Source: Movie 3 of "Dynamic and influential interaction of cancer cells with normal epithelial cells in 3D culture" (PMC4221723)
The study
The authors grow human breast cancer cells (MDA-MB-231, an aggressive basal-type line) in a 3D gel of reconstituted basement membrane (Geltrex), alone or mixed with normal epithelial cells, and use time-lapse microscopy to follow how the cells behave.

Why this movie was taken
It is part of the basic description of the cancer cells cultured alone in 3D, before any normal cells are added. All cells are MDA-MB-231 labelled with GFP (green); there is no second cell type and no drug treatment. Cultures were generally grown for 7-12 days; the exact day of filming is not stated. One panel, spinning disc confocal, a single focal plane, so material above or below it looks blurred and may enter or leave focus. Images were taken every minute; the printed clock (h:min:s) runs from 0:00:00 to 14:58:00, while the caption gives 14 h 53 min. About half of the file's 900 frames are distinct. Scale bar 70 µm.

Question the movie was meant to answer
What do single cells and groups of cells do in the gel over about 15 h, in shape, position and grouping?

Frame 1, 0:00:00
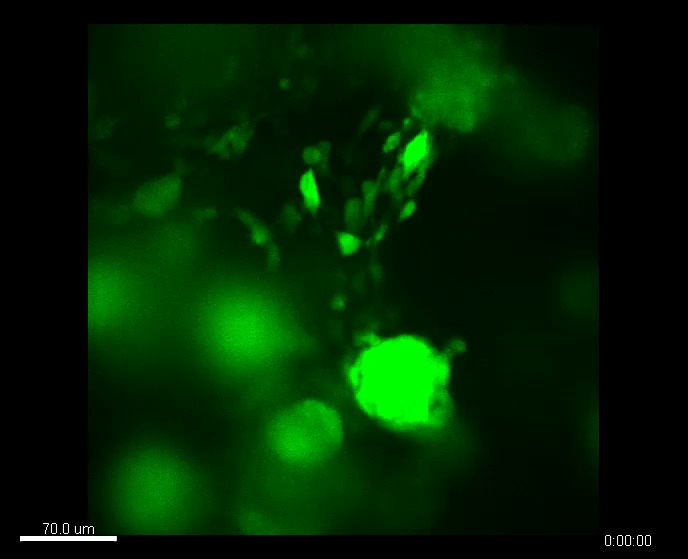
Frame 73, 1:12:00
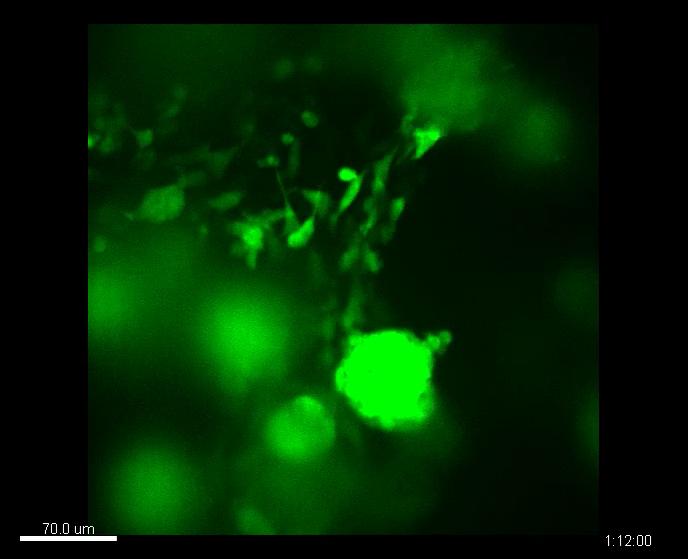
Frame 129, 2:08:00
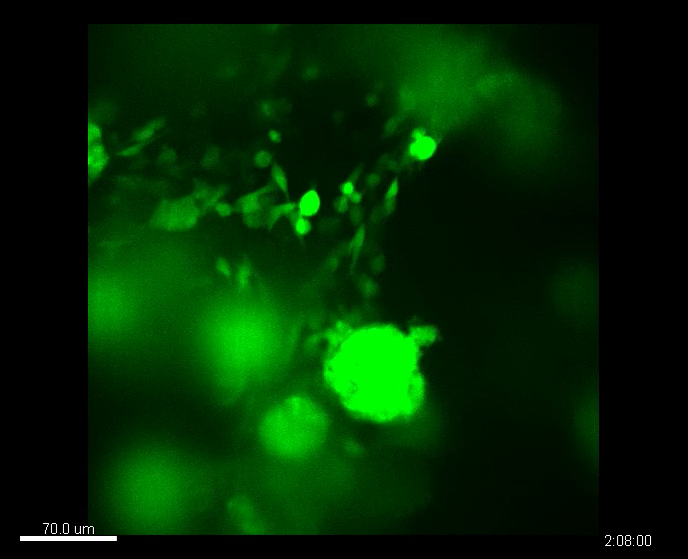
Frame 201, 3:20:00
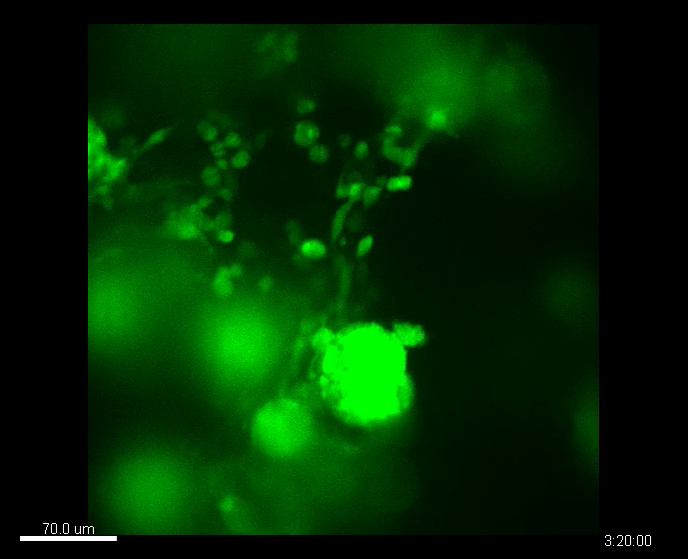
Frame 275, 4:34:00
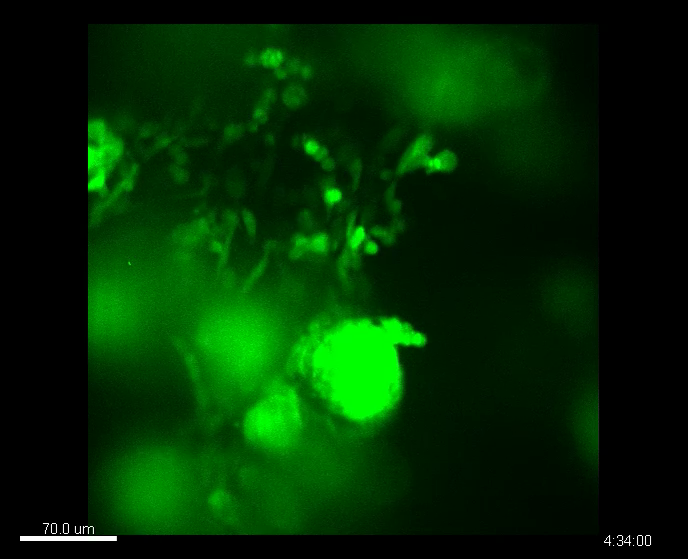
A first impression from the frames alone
Inward convergence may come from several directions, like a contracting gel, not only from two aggregates approaching each other. Seen: the large aggregate moves toward the middle of the culture while the field-edge aggregate moves toward it. The contact sheets also show a third, out-of-focus mass creeping in from the opposite border: only a sliver at about 1:16, nearly a full round spot by 12:34-14:58. A fainter mass near it also seems to end further inward, and the upper blurred mass spreads downward. The low blurred mass barely moves, so simple stage drift does not fit. Inference: cells may be contracting the shared gel as a whole, with aggregates carried as passive markers. The notes considered only pairwise approach. Blurred masses may also seem to move or grow because their depth changes.

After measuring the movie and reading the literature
Cancer cell clumps draw together late in filming
In one 15-hour film of breast cancer cells in a soft gel, most of nine clumps tracked at different places and depths drew closer together in the second half, but nothing in the film shows whether a shrinking gel or pulling by cells moved them.

The reader saw clumps of breast cancer cells coming inward from several sides and suggested that a shared gel is contracting. The approach is real in the second half of this one film. Its cause cannot be told, because nothing marks the gel.

From 7.5 to 14.5 h, 31 of 36 distances between nine tracked clumps shorten (p=0.0016). The result survives dropping any clump and other start times, and five clumps without clear focus change give 10 of 10. Seven of nine move inward after the shared shift is removed. The right-border clump really travels: its flank advances about 42 µm while its fitted brightness and width show no matching trend. The low clump stays within about 20 px. Such unequal motion rules out one simple stage shift.

Much goes against the wider claim. In the first 7.5 h there is no common convergence (22 of 36 pairs, p=0.19). Then the large aggregate and a smaller one below it move about 50 px left while most others stay. Later the large aggregate goes down and comes apart. The late convergence point is fitted below the image, not in the middle. Block matching over the whole field gave a contraction of about 1.8% of area per hour that reverses with the film. Split by region, it comes from outside the cell cloud (late -2.27±0.54, 13 of 15 windows); inside, there is none (+1.28±0.99, 6 of 12). Freely migrating cells could hide a moving gel there, but this does not support uniform contraction. Upper and faint clumps also change focus.

Other movies give no clean repeat. Movie 1 moves like a sheet, movie 5 shows no convergence, and movie 2 is weak and dominated by a network. In movie 4, clumps do converge (45 of 55 pairs), but by local merging with visible protrusions, which favours the rival.

I favour uneven compaction of the surrounding material (about 40%), only just ahead of pulling by cells or independent clump movement (35%); slip of a weakened gel remains possible (18%).

The paper says only that aggregates move and spin, and Fig. 1E crops two small ones; Fig. 2 concerns co-cultures. The nearest known result is matrix drawn inward over more than 500 µm by spheroids of the same line; cell cables pulling aggregates together are also known. What is left is one further, unproven case with many clumps. Beads in the gel, z-stacks and a myosin inhibitor would decide.

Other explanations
1. Local pulling through cell bridges, or clumps moving separately: about 35%. For: asynchronous timing; cell streams between the upper mass, large aggregate and edge aggregate; movie 4 shows clumps merging with visible protrusions; contracting cables are published. Against: right-border masses show no bridge in this plane, though one at another depth is possible.

2. Passive slip, flow or sinking of a weakened gel: about 18%. For: movie 1 carries masses at several depths together; the paper found MDA-only gel fragile after a week; the late main movie shares a downward motion of about 4 px/h. Against: approach remains after subtracting the mean shift.

3. Depth change, haze or saturation alone: about 6%. For: defocus of upper masses, broadening of the faint one, median brightness nearly doubling. Against: five masses without the clear focus changes still give 10/10 pairs.

4. Rigid stage drift alone: about 1%. Against: unequal simultaneous displacements and a sign that reverses with time.

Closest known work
Nearest: PMC13768457 (opened). MDA-MB-231 spheroids in basement-membrane extract draw matrix landmarks inward beyond 500 µm, mean 2.9 µm/h with Invasion Matrix and 47.1 without, with regional delays. Same: cell line, gel family, range, uneven onset. Different: matrix itself tracked, around a spheroid. Left as new here: only the case of many separate clumps approaching in a long-term culture, without proof that gel moves.

PMC4366230 (opened): tumorigenic aggregates in Matrigel coalesce, pulled by contracting facilitator/probe cells and cables. Same: clumps approach over hours. Different: pairwise, through visible cells.

PMC6590889 (opened): MDA-MB-231 aggregate coalescence, sped by fibroblasts; passages read gave no gel field.

Search listing only: PMC5338862 (melanoma coalescence), PMC11069407 (glioblastoma spheroids contracting collagen).

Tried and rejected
- An inward field through the whole movie: rejected (early p=0.19-0.37).
- Uniform contraction of the field: not supported, since the cell cloud does not converge.
- Using the whole-field block divergence as independent proof of a shrinking gel: withdrawn, because of that regional split.
- Rigid stage drift alone: rejected.
- The 7.5 h split was chosen after seeing tracks; other splits agree. Masses were hand-picked.
- Failed methods: search range too small; no output; single-Gaussian faint-mass fit failed; border-clamped templates cannot move sideways; upper and 'blur245' DoG peaks jumped to cells.

